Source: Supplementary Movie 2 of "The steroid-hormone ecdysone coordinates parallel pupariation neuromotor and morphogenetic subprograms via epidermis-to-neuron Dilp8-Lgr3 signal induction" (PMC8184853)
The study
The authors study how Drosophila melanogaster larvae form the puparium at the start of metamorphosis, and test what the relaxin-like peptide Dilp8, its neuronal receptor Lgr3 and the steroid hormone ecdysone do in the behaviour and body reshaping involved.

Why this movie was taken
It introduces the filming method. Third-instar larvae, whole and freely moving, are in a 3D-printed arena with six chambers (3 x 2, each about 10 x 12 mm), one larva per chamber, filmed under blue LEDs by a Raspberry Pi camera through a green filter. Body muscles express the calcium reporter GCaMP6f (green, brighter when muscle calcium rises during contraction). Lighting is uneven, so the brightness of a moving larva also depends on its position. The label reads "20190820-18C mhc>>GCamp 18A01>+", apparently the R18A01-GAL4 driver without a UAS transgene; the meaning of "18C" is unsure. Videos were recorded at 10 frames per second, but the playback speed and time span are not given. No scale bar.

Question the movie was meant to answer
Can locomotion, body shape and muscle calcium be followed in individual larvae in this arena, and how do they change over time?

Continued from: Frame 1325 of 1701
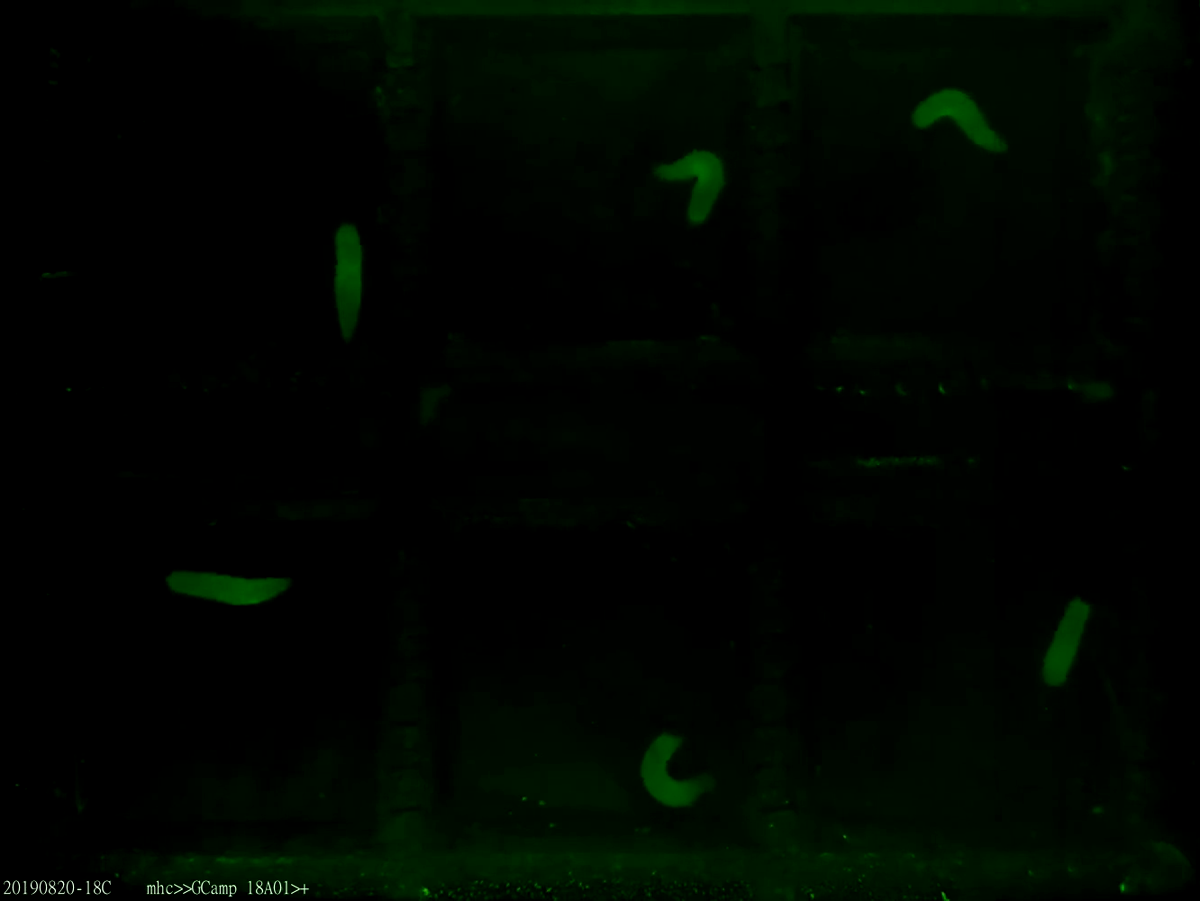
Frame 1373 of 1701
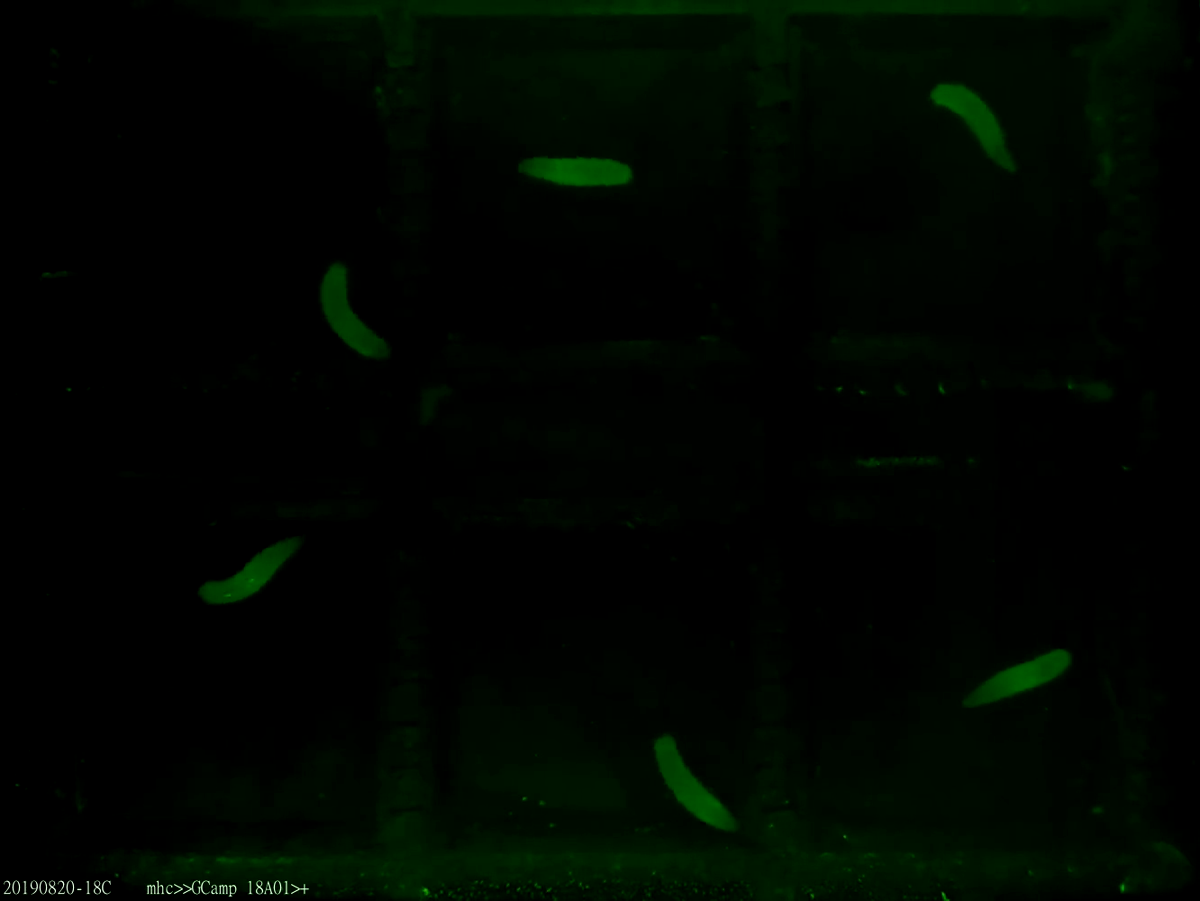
Wandering continues, and larvae that were bent or shortened now carry through to new headings. The lower-right larva reverses its shortening, as expected of an escape turn and not pupariation: its tapered head swings off toward open space over a nearly fixed rear, and its rear then follows by about half a body length. The upper-middle larva stretches out of its fold and crawls over three-quarters of a body length with a straight trunk. GCaMP6f bands run from its rear to its head every 9 frames, so one-sided drive has yielded to fast forward waves.

The lower-middle larva opens its C over a planted rear. The lower-left one bends its head aside and advances modestly, while the upper-left larva turns toward the partition and then holds the curve almost still, perhaps pausing at contact. The upper-right larva barely travels, its trunk and rear unbending behind the front.

In the upper-left larva, the travelling GCaMP6f bands stop as it turns and pauses, after little displacement. That fits the wave generator falling silent during the pause better than a change in lighting.

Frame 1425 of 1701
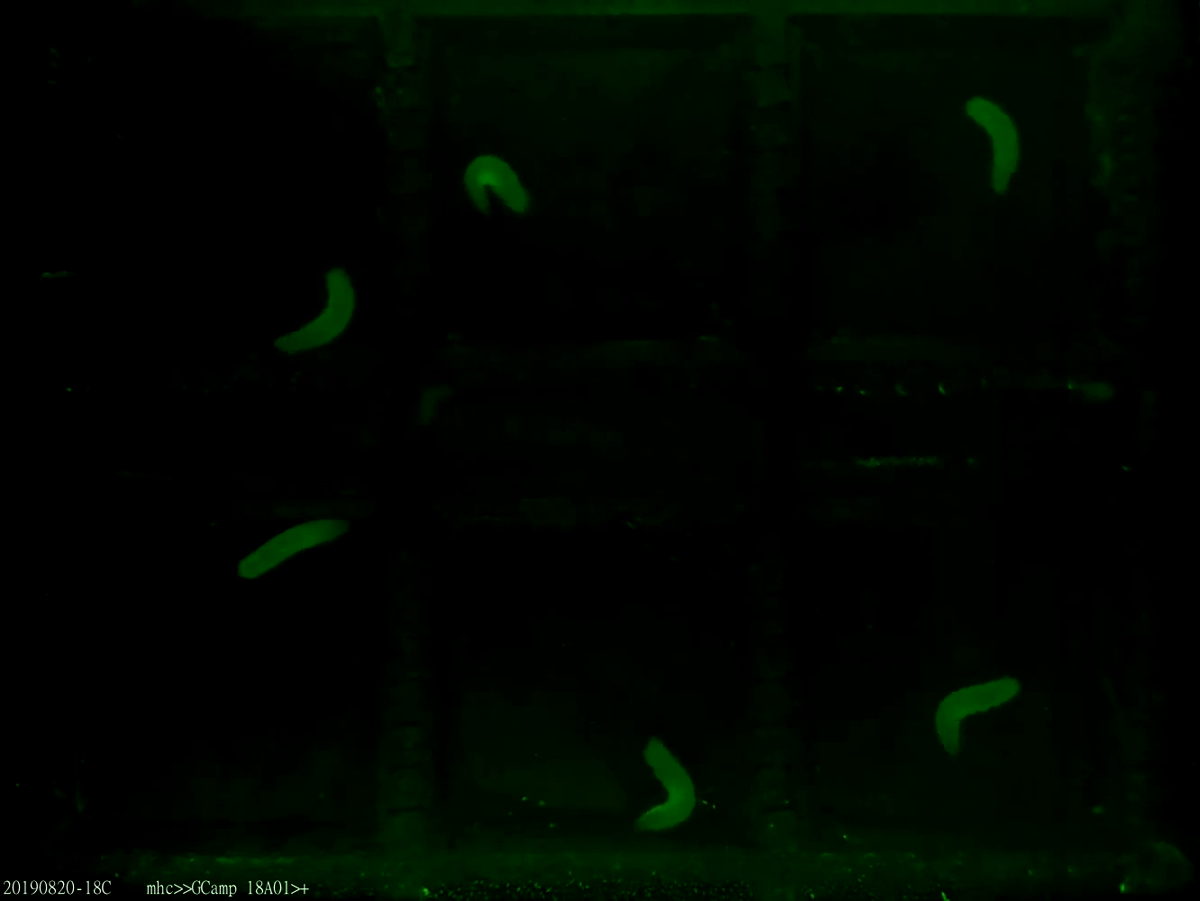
The wandering larvae again break off runs to turn, and in four of them the rear stays almost planted while the head swings. The upper-left larva ends its pause at the partition: its front retracts, leaving the body short and straight, then swings to the other side and re-extends. The lower-middle larva does the same near its edge. Longitudinal muscles probably shorten both sides of the front together before drive becomes one-sided.

The upper-middle larva crawls about three-quarters of a body length with rear-to-head GCaMP6f bands every 9 frames. The bands then stop, and it pulls its front back close to the partition and folds into a hairpin. The lower-right larva advances about half a body length, then bends its head sharply. The lower-left and upper-right larvae advance by roughly a third of a body length.

GCaMP6f is clearly brighter on the inner side of the upper-middle larva's hairpin, as in earlier sharp bends. This fits the one-sided contraction inferred for turning, though tissue bunched in the fold could look the same. The shortenings that preceded turns reverse, so they do not signal pupariation.

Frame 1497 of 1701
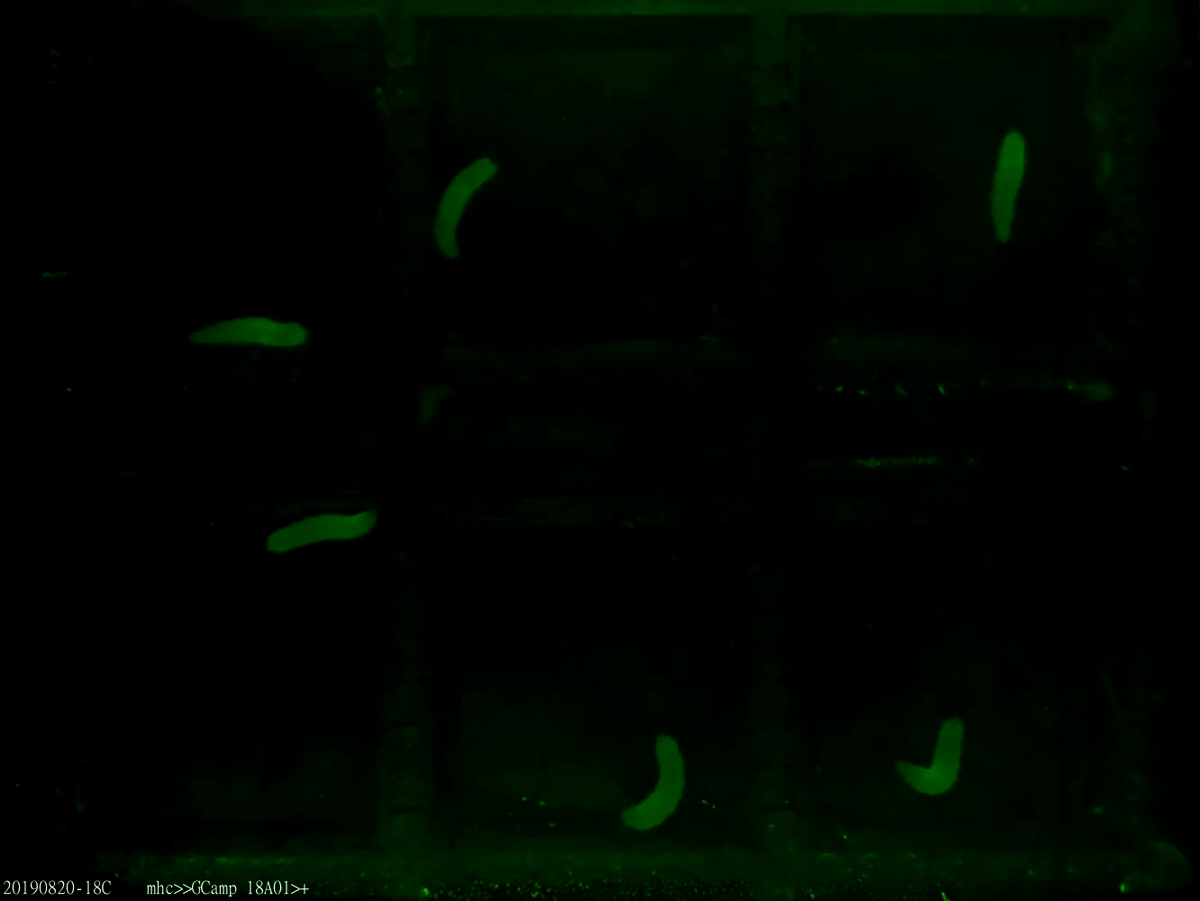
The wandering larvae mostly finish turns and convert them into crawling, while the lower-right one completes the cycle from turn to run to new turn. It straightens and runs roughly two-thirds of a body length, shortens, then hooks its tapered head sharply aside over a nearly fixed rear. Forward waves have given way to shortening on both sides of the front, then probably to one-sided drive.

The upper-middle larva tightens its hairpin into a near-ring, then extends head first and draws its rear through the bend. The inner patch of GCaMP6f persists through the near-ring but weakens gradually as the bend, first concentrated at one point, spreads along more of the body, and it evens out as the fold opens. Bunching would follow the local bend in the same way, so this signal does not separate calcium from folded tissue.

The upper-left larva's rear follows its new heading for about three-quarters of a body length as the body thickens and re-stretches, with GCaMP6f bands passing from rear to head. The upper-right and lower-left larvae advance less, and the lower-middle one casts over a planted rear. No shortening persists, so pupariation has not begun.

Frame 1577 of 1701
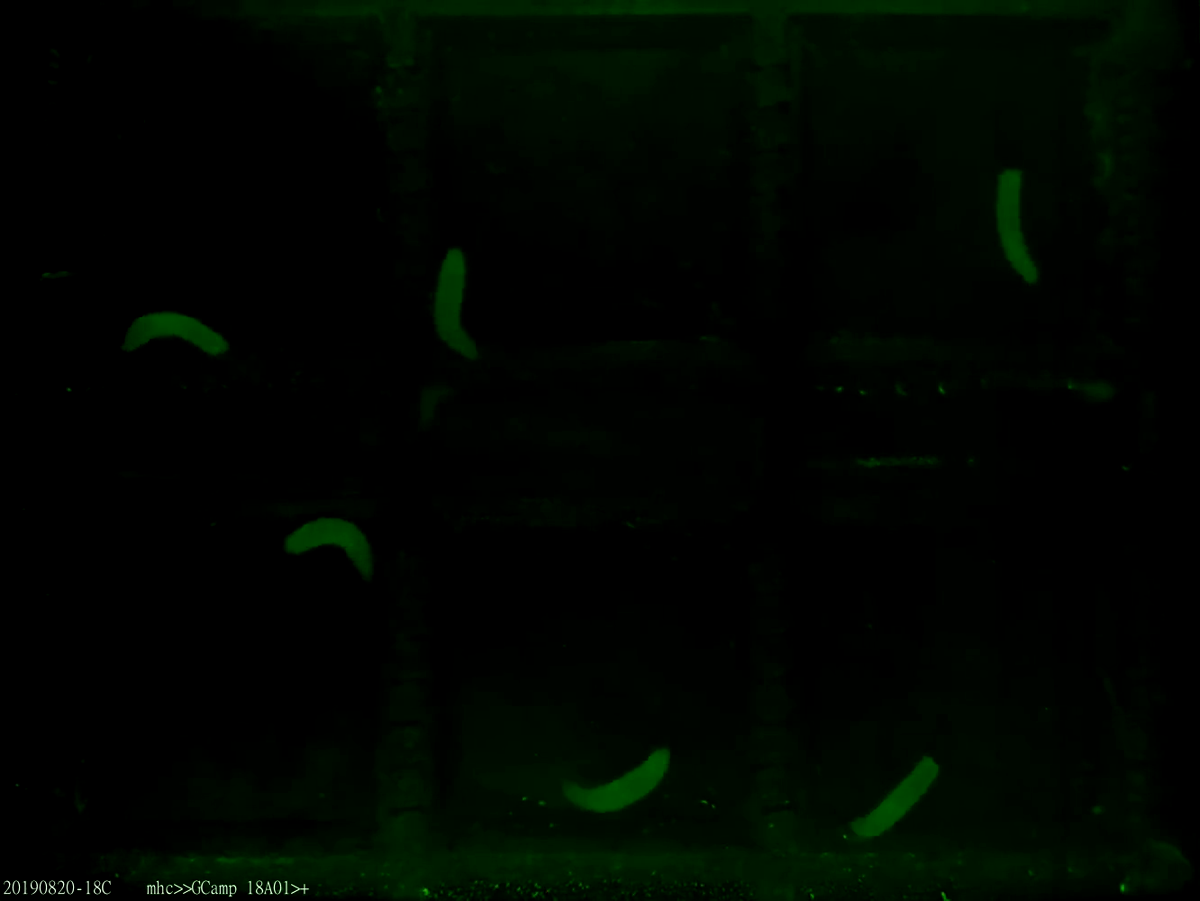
Wandering continues, and the lower-right larva again shows that deep folding is steering and not pupariation. It closes its hook into a near-ring, then unrolls with its tapered head leading and straightens almost fully. The lower-middle larva also folds more tightly before its head opens away from the edge, while the lower-left one draws its front back from the partition and bends it along the wall, its rear creeping forward. Touch may guide that redirection.

The upper-left larva crawls about two-thirds of a body length and the upper-middle one most of a length, until its head nears the far edge and hooks aside. The upper-right larva advances about a third, then bends.

In all three crawlers, GCaMP6f brightens first at the rear as that end moves forward, and the band then travels to the head. In the upper-middle larva it recurs about every 17 frames, half the rate of its earlier fast runs. This fits the posterior contraction known to start forward waves (PMC3156121), and shows one animal changing its crawling rhythm.

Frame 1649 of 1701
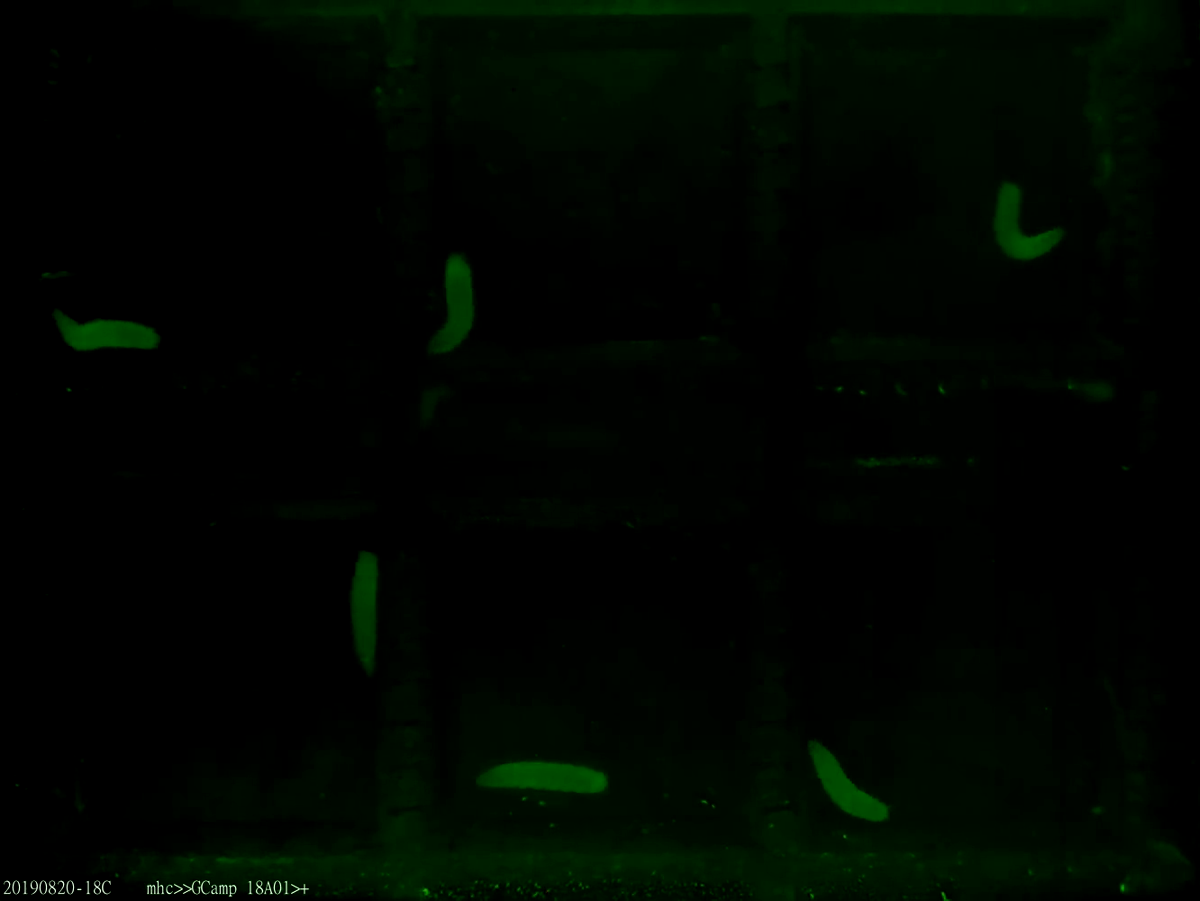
Wandering continues, and the lower-right larva again shortens its front before reversing a turn. It crawls to the chamber edge and bends its head toward it, then becomes briefly short and straight. Its tapered head next hooks to the opposite side and stretches into open space. The rear moves little during the reversal, so both sides of the front probably contract together before one-sided drive takes over.

At the far edge, the upper-middle larva swings its head from one side to the other with little net travel, resembling casting. The upper-right larva progressively hooks its front over a nearly planted rear.

The lower-middle and lower-left larvae draw their rears round earlier bends and straighten along headings their heads had set; the latter follows the partition, perhaps by touch. The upper-left larva runs over half a body length before bending its head.

GCaMP6f bands run from rear to head in all three of these advancing larvae, about every 15 to 20 frames, and lead each forward step of the rear. In the upper-right larva no such band runs while only its front bends. None shows lasting puparial shortening.

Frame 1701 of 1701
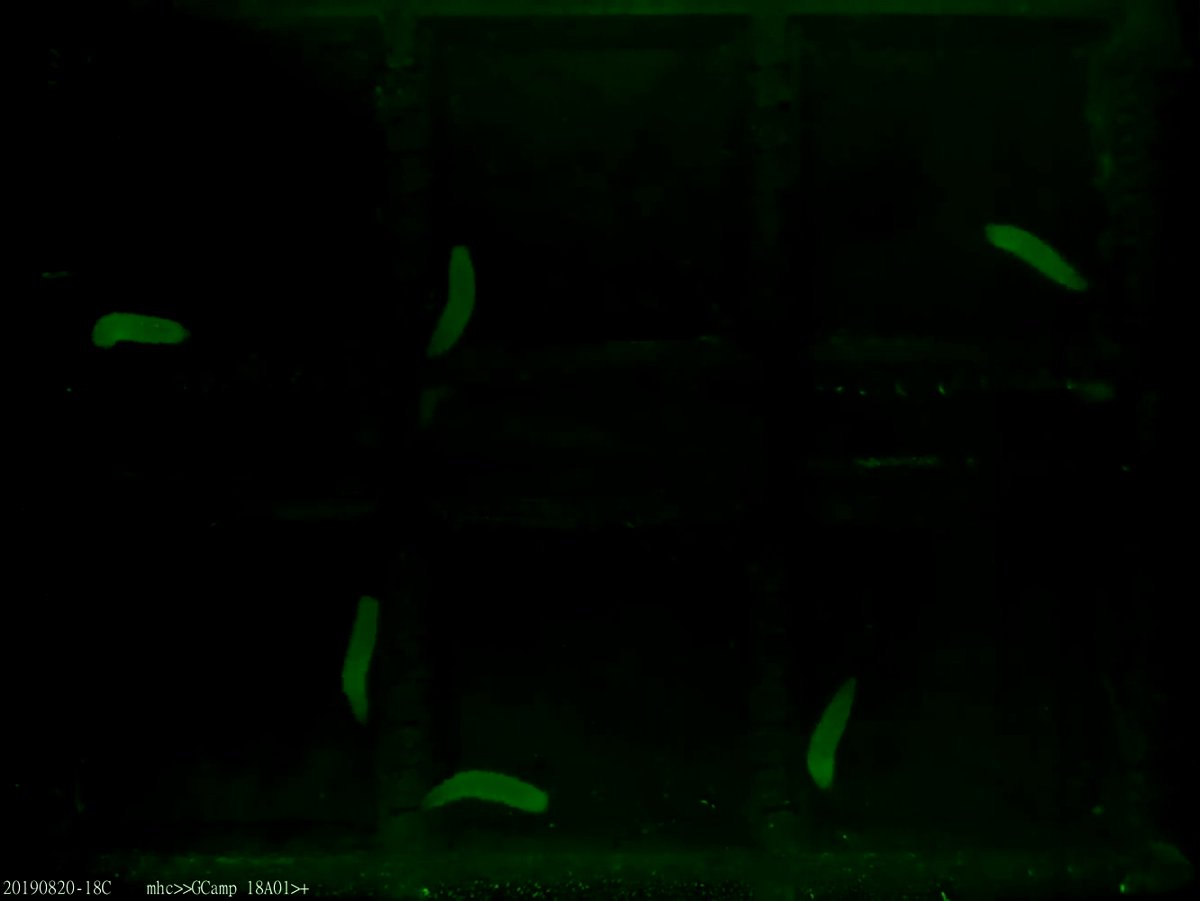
Wandering continues to the end of the movie, with retreat and steering now overlapping in the upper-left larva. It pulls its front back at the side wall and hooks it to the opposite side; a GCaMP6f band then passes from the bend to the rear, which shifts backward by about a fifth of a body length while the front stays bent. One-sided anterior drive can therefore coexist with a reversed wave behind it, not only follow it.

The lower-right larva hooks its tapered head aside, then draws its rear through the bend and re-extends. The upper-right one similarly unfolds along its head's heading. The lower-left larva advances about 0.4 body length along the partition; the lower-middle one advances about half a length until its head nears the partition, then shortens and bends. The upper-middle larva barely moves, and its GCaMP6f shows almost no travelling bands.

In the crawlers, the bands run from rear to head. Locomotion, shape and segmental contraction waves are therefore all followed here, although a rise in calcium cannot be fully separated from muscle bunching. No larva pupariates, so this movie cannot show that transition.

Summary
Six wandering third-instar larvae crawl and steer throughout frames 1–1701 (about 170 s if every recorded frame was kept). Forward crawling is driven by contraction waves that GCaMP6f shows directly: a brighter band runs from rear to head and the rear steps forward (1–89, 833–889). In steady runs the bands recur every 9 to 19 frames, or 0.9–1.9 s at 10 frames per second. The upper-middle larva makes the fastest runs, and later slows to about every 17 frames (1497–1577). One-sided contraction probably drives the bends, in which the tapered head sets a heading and the rear follows (169–213).

The larvae switch repeatedly between runs, head casts, deep folds and retreats. In retreats the band reverses, running toward the rear as the rear moves back. All six larvae do this at least once, for example at 89–169, 213–341, 425–521, 1029–1105 and 1181–1325. Tight folds reopen (669–833, 1497–1577), and short, thick postures re-extend (1029–1105, 1373–1425).

All six are still slender and mobile at 1701. Ecdysone, Dilp8 and Lgr3 are not reported by any signal here.

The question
Largely yes. Locomotion and body shape are followed clearly in each larva: a run appears in frames 1–89, retreat and redirection in 341–425, and reversible shortening in 1029–1105. Body length and width fluctuate but show no lasting trend.

Muscle activity is followed too. About 200 clear forward bands could be traced in the six larvae, nearly all with a forward step of the rear. As a band passes mid-body, GCaMP6f there rises by about 12–16% while the body widens by at most about 3%, so uneven light is excluded and thickening alone is unlikely. Longitudinal bunching of muscle remains a confound, since a muscle GFP that does not report calcium also brightens in contracting segments (PMC3156121). The whole body's signal rises only a few per cent around a wave in most larvae. Absolute calcium therefore cannot be read here. No larva pupariates, so the movie shows that the method works for wandering larvae, not how the signals change at that transition.

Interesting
First, retreat often precedes turning, repeatedly in the upper-middle larva (1–169, 889–1029, 1181–1325). The reversed bands make the backward drive itself firm; its trigger is not. Touch to the head, blue light and dead ends can each evoke backward crawling in other experiments (PMC7605633), and these larvae face walls under blue light. Compare retreats at walls and in open space, then repeat with the touch or light-sensing neurons silenced.

Second, a reversed wave can run behind a front that is still bent (669–833, 1181–1269, 1649–1701), whereas elsewhere retreat comes first and bending follows. Head steering and trunk waves may thus be controlled separately. My confidence is moderate, since few cases were seen. Image left and right muscles at higher magnification through such a step. The same recording would test whether both sides of the front contract together before it swings to the other side (1373–1425, 1577–1649).

Third, GCaMP6f is brighter on the inner side of sharp bends in all six larvae, by about 10–20% in the tightest ones, and more so the sharper the bend. One-sided calcium is the simplest active explanation, but bunched tissue would also follow the bend. In the upper-middle larva's hairpin (1425–1497) the patch weakens as the bend spreads, which fits either. My confidence is low. Add a calcium-insensitive red fluorophore in the same muscles and measure the ratio during waves and bends.

